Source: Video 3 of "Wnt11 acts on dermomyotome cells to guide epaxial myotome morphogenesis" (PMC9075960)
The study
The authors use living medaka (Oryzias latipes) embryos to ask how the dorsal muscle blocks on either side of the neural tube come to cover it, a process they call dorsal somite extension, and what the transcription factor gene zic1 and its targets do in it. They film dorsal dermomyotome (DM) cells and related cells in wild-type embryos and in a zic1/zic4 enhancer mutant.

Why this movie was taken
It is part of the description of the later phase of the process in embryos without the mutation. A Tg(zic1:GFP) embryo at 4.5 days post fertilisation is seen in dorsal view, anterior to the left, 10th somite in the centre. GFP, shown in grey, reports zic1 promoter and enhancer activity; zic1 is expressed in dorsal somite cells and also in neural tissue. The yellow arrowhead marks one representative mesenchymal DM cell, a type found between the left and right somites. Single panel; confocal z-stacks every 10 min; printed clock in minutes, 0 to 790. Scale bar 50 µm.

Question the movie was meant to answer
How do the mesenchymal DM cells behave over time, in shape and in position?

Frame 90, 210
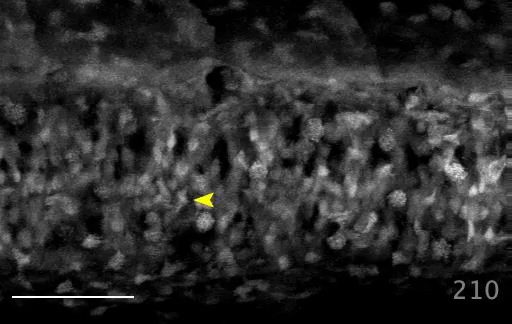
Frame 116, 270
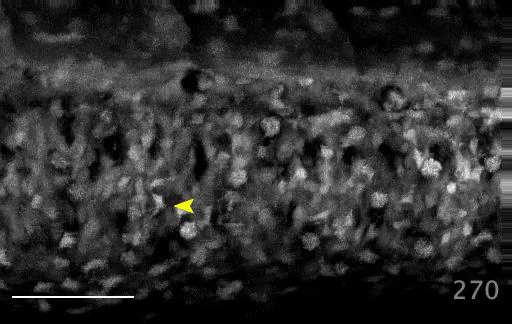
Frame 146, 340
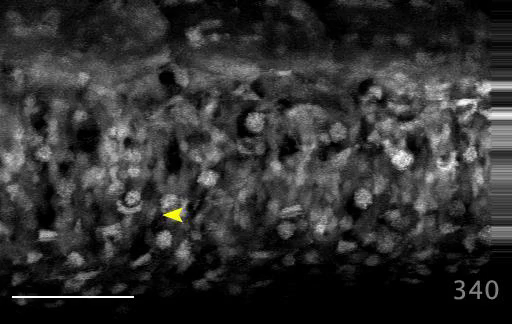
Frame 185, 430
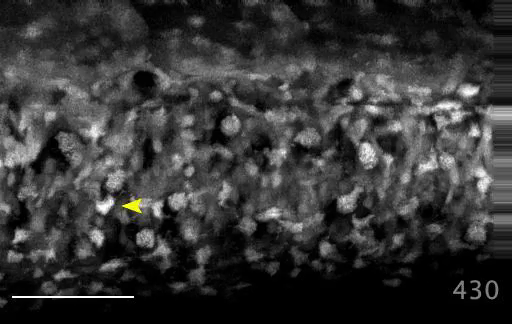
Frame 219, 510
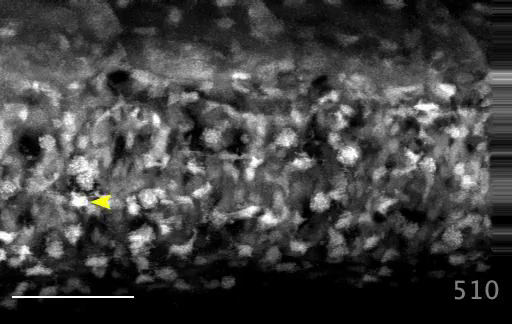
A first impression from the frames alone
A DM cell curves around an empty hollow, then holds a mobile granular cell as a cup for about 100 min before releasing it. The frames show the marked cell curved at about 240 min, ringing a granular cell at 290-310, drawn out as a thin crescent at 340-380, then compact and star-like at 400-420 once the two separate. Curvature before occupancy argues against simple indentation by the granular cell. A similar rim around a granular cell appears posteriorly at the end (790 min). The background describes no heterotypic wrapping between DM mesenchyme and another cell type. Inference: DM cells may form transient niches or guide surfaces for migrating cells, or may test contacts before covering the cord. Overlap in depth remains an alternative.

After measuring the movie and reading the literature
Mesenchymal cell briefly cups a round granular neighbour
In one living medaka embryo, one star-shaped mesenchymal cell above the spinal cord lay as a crescent against a round speckled cell that had moved in beside it for about 100 minutes, then became compact after the round cell moved off.

This rests on one cell pair in one embryo, without depth views or a second marker; contact in depth, cause and cell identity are untested.

The marked cell belongs to the loose network of dermomyotome-derived mesenchyme that fills the gap between left and right somites. The first reader saw it curve around an empty space, hold a granular cell and release it.

The middle of that story is real. Once field drift is removed, a bright crescent lies against a round speckled cell at 11 of 11 time points from 280 to 380 min, with a thin dark line between them in the clearest frames. The centres are 4-8 um apart then and 10-12 um apart before and after. The crescent shifts from posterior to lower anterior, and the mesenchymal cell is compact by 410 min. Not every measure is clear: solidity and length overlap between phases, and the entry step has a slightly low frame correlation, so a small depth shift cannot be excluded.

The beginning and the meaning do not hold. The notch at 240-250 min is gone by 260, when the cell is a rod, and at 270 it is a compact wedge. A granular cell already stands 11-12 um away and then moves in, by 7.9 um in the last step. Nor is it visibly held: it barely moves in the cup, makes one 5.7 um jump, and barely moves afterwards.

The best reading is shape accommodation between a protrusive cell and a round neighbour. Whether it is passive or active is inference. Weaker examples, chosen by eye, fit: a neighbouring cell curved near 380-390 min and rims beside unlabelled dark spaces, flattening in Video 4, where 0 of 2 granular cells followed had a long-lasting cup, and the paper's sections. The marked pair at 340 min scored highest of 426 round textured detections, but the survey showed no enrichment around round cells and was too weak to give a frequency. No clear rim was found at 2 posterior cells followed towards 790 min.

The granular cells may be pigment-lineage cells: the authors star larger ones as pigment cells, and medaka leucophores are on the dorsal midline and bright in GFP filters by this stage. Their number exceeds leucophores alone.

The paper describes protrusive, stationary mesenchymal cells but not this contact. I score it as a genuine but ordinary cell-shape event. A membrane label with a pigment-cell marker, xz views and many scored pairs would decide whether cupping is specific.

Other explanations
1. Depth overlap without contact (about 18%). For: single channel, projection not stated in passages read, no xz view, lowish correlation at the entry step. Against: the crescent follows the round outline over 11 time points with a dark line in the clearest, and shape changes with entry and exit.
2. Active, specific wrapping, niche or guide surface (about 10%). For: long contact, high completeness. Against: one case, no lasting pre-formed cup, granular cell equally still outside.
3. Attempted engulfment or phagocyte probing (about 4%). For: cup shape. Against: no closure and both cells persist; no marker to test it.
4. Tracking error, arrow on different cells before and after (about 3%). For: 10 min steps in crowded tissue. Against: a bright cell stays within a few um after registration.

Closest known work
Nearest opened: PMC9075960 (source). Same cells, protrusions and stationary behaviour described, cells bordering round spaces shown. Left as new: only the time course of one such cell around one granular cell.
PMC3974636 (opened in passages): medaka leucophores on the dorsal midline from 3.5-4 dpf, autofluorescent through a GFP filter; bears on identity only, no mesenchymal contact.
PMC10997200 (opened in passages): zebrafish fibroblast and muscle progenitors pattern xanthophores through csf1; same tissue pairing if the granular cells are pigment cells, no wrapping in passages read.
PMC7591588 (abstract only): fin mesenchymal pseudopodia encircle collagen fibres, not cells.
PMC7593555 (abstract only): killifish leucophore-like cells fluoresce in GFP filters; identity only.

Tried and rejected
Curvature before occupancy: segmentation and close-ups, came out against. Holding: step lengths in and out of contact, came out against. Refocus or splice: registered correlation shows no clear break, but the entry step is third lowest. Frequency of cups: inconclusive. Arcs of 90 degrees or more in 1.5% of 1230 round-isolated and 1.0% of 709 other detections; median arc was lower for round-isolated (20) than for other (30), so no enrichment; many detections are not granular cells and the known pair itself reached 90 at only 3 of 11 points. The randomly paired neighbour test asked for by the first reader was therefore not properly met. Ten literature searches at most were allowed; those run found no direct report of dermomyotome mesenchyme wrapping another cell type, which is not proof of absence.

